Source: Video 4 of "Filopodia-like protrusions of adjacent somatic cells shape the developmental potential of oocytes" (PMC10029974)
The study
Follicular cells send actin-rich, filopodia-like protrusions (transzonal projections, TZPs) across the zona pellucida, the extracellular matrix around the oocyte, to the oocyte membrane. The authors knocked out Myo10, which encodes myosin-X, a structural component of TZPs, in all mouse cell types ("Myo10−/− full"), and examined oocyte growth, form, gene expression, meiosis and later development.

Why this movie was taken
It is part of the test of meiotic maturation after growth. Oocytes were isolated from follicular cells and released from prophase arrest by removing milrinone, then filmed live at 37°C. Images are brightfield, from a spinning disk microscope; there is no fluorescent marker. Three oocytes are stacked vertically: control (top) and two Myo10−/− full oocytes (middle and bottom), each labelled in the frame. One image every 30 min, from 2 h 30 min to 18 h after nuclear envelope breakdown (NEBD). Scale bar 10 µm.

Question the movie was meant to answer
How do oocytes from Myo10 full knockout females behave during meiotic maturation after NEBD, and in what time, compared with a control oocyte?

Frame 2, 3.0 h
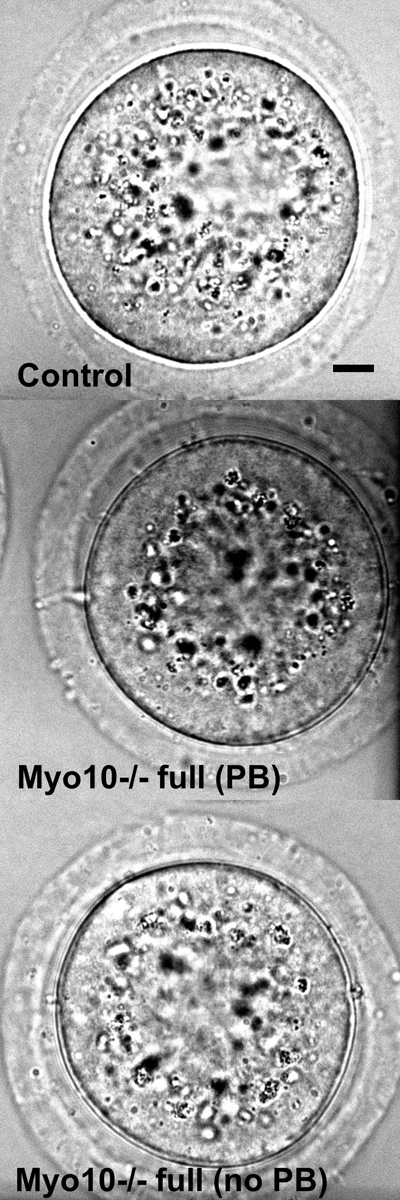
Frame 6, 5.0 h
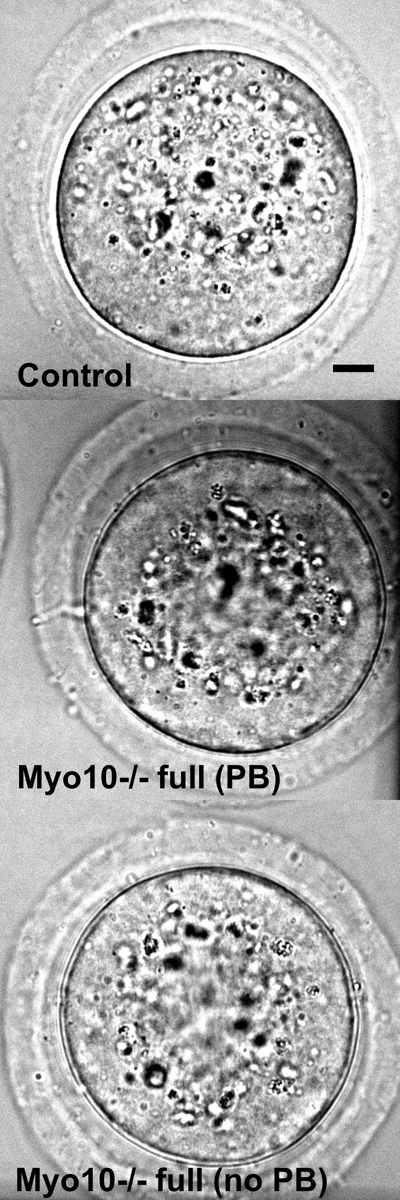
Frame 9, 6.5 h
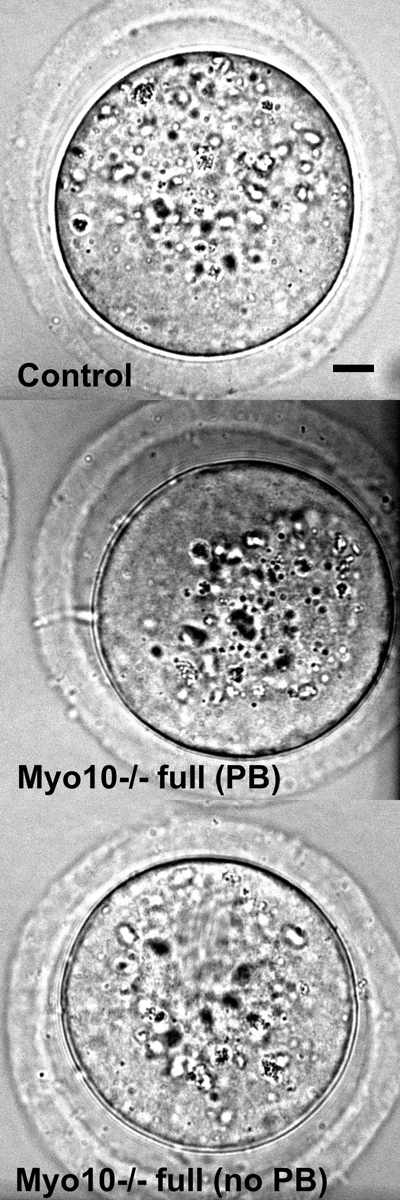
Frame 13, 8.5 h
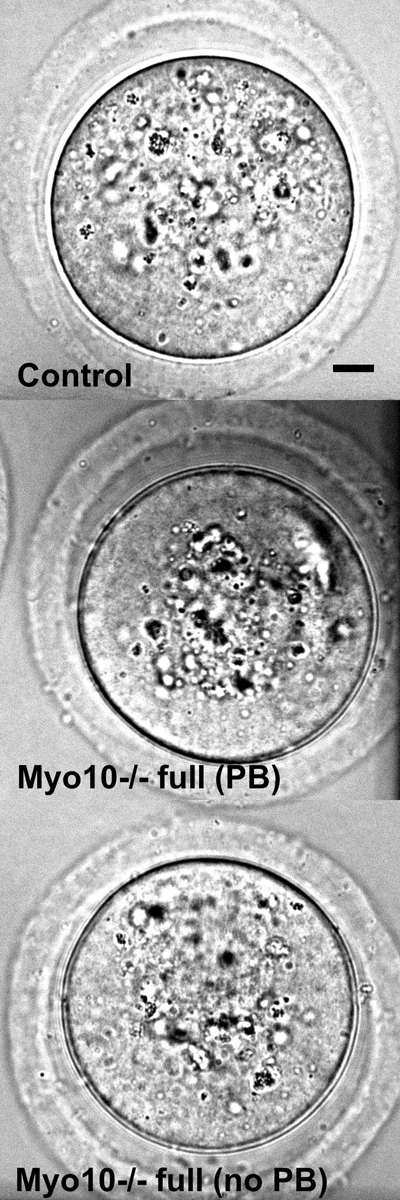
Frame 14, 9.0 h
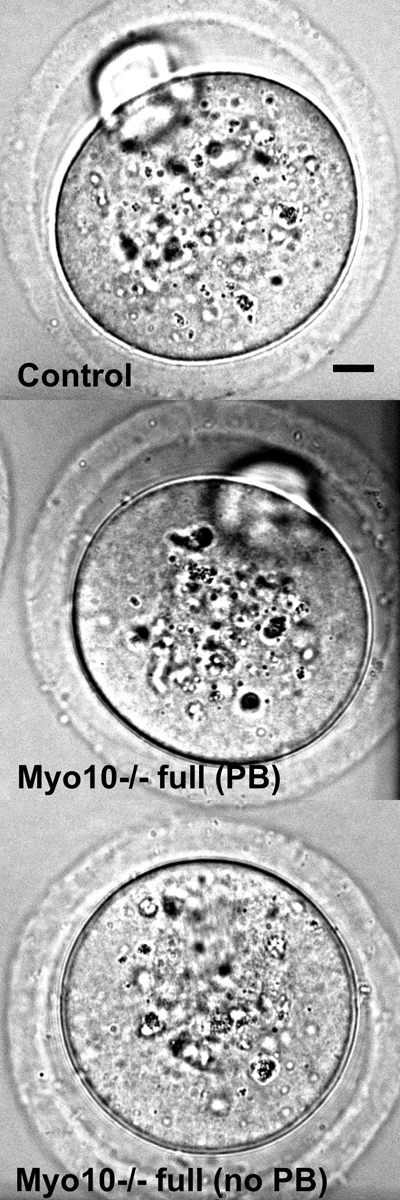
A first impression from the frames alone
One-sided organelle packing precedes division and marks the future polar body side; the oocyte that fails never packs. In the control, inclusions withdraw from one cortex by about 5 h. In the dividing mutant they pack into one half by about 6.5 h. In both, the polar body emerges on the packed side, opposite the clear cap, roughly 2 to 4 h later. The undivided mutant shows no lasting one-sided clearing at any time, although its presumed spindle zone reaches the cortical region. Other work shows that mitochondria and ER gather around the meiosis I spindle. My inference is that packing reports a step separable from spindle position, such as microtubule-motor transport or cytoplasmic maturity, and could predict division without labels hours ahead. With three cells, rotation or chance could give the same pattern.

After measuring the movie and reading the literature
Granule packing in oocytes does not predict division
In this movie the granules of both dividing mouse eggs crowd toward the side where the polar body later forms, but in a companion movie an egg that never divides crowds its granules just as strongly toward its off-centre chromosomes.

What could not be tested comes first. Nine example oocytes, three undivided, cannot test prediction; Video 4 has no spindle marker; nothing was perturbed.

A mouse oocyte moves its meiosis I spindle to one side and pinches off a small polar body there. The first reader saw granules crowd toward that side in the two oocytes that divided, not in the one that failed, and proposed a separate step that predicts division hours ahead.

In Video 4 the packing is real in 2 of 2 dividing oocytes. Before division the granule centroid lies 0.18 of the radius off-centre at 91 deg in the control (polar body about 115 deg) and 0.17 at 48 deg in the mutant (polar body about 39 deg), against 0.05 in the undivided oocyte. Two details are wrong. The dividing mutant is lopsided from the first hours (0.16 over 2.5-4 h). The undivided oocyte becomes one-sided later (0.14 over 13-18 h), and its granule edge is weakly biased earlier (0.08-0.10).

The link to outcome does not hold in 2 of 2 companion movies. In Video 6 the oocyte that never divides packs toward its chromosomes at 0.10-0.12 by 5.5-9 h and 0.21 afterwards, even with chromosome signal masked. Its dividing siblings show 0.04, or 0.07-0.10 for dark granules after masking. In Video 5 the two dividing oocytes pack weakly, while the undivided one visibly clears one side and forms a crescent behind its spindle. So at least 1 of 3 undivided oocytes meets the reader's own refutation criterion.

The best reading is that granules redistribute with the off-centre spindle. The side on which granules reach furthest matches the chromosomes within 1-4 deg in 3 of 3 Video 6 oocytes, in all 22 frames within 45 deg, divider or not. Against it, Video 5 agrees well in only 1 of 3, the others being 29-55 deg off at low amplitude; and the unmasked centroid points away from the spindle in 3 of 6 labelled oocytes, as if the granules trail. The early packing of the Video 4 mutant could also precede spindle movement; that remains open. Cause is inference, as is any role of tilt.

The source paper shows these oocytes in Fig 4A but does not report granule asymmetry in the parts read; it reports normal spindle position (Fig 5E) and metaphase I arrest. Labelled mitochondria are known to surround the spindle and turn asymmetric as it migrates (PMC6959240). Left over is a possible label-free sign of spindle direction in some oocytes, not a predictor of division.

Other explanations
1. Packing is a separate competence step lost in oocytes that fail (first reader). For: Video 4 before 9 h, 2 of 2 dividers 0.17-0.18, 1 of 1 non-divider 0.05. Against: 1 of 3 non-dividers across movies packs strongly (Video 6), and of six dividers only the two of Video 4 have an unmasked pre-division vector above 0.10 (others 0.04-0.07). About 5%.
2. Focal plane, tilt or rotation decides how one-sided a cell looks. For: one brightfield plane is shown; polar bodies shift apparent position between frames; the Methods measured only spindles parallel to the plane. Against: does not alone give the match to chromosomes in 3 of 3 Video 6 oocytes. Contributor likely; main cause about 15%.
3. Illumination or frame edge in the dividing mutant of Video 4. For: dark edge on the packed side, packing present from the first frames. Against: background-normalised and visible by eye. About 7% for that cell being mainly this.
4. Chance in three oocytes. Does not explain the packing itself, but is the likeliest source of the apparent outcome link in Video 4. About 8% for everything seen.

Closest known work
Nearest, opened: PMC6959240, Duan et al 2020. Labelled mitochondria surround the mouse meiosis I spindle and change from symmetric to strongly asymmetric as migration starts, more around the back half, none at the front; asymmetry and motion emerge together. Same: one-sided organelle redistribution tied to spindle migration; the trailing clumps in Videos 5 and 6 resemble it. Differs: labelled mitochondria measured relative to the spindle. Left as new: only that unidentified brightfield inclusions also shift relative to the cell centre, and in one arrested Myo10 KO oocyte keep doing so to 18 h.
Opened: PMC11095938, FMNL2: ER and mitochondria concentrate around the spindle; knockdown clumps them. PMC9377708, Oocytor: predicts maturation outcome from transmitted-light features such as zona texture and particle size; no asymmetry vector in the passages read.
Abstract only: PMC8077531, oocyte MYO10 dispensable for spindle positioning.

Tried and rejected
Centroids of textured and dark inclusions, with and without masking spindle/chromosomes; outer-edge vector, four parameter and masking settings. Results disagree in weak cases: unmasked centroid points away from the spindle in 3 of 6 labelled oocytes, outer edge points toward it within 55 deg in 6 of 6. Centroid and edge measure different things (trailing clump versus clear cap), so neither is called the asymmetry. First circle fit failed in a few frames and was refitted with bounded radii. My first report said Video 6 dividing siblings show 0.04; with masking the dark-inclusion values are 0.07 and 0.10, now given. I also withdrew the claim that packing is never earlier than spindle movement, since Video 4 has no spindle marker.

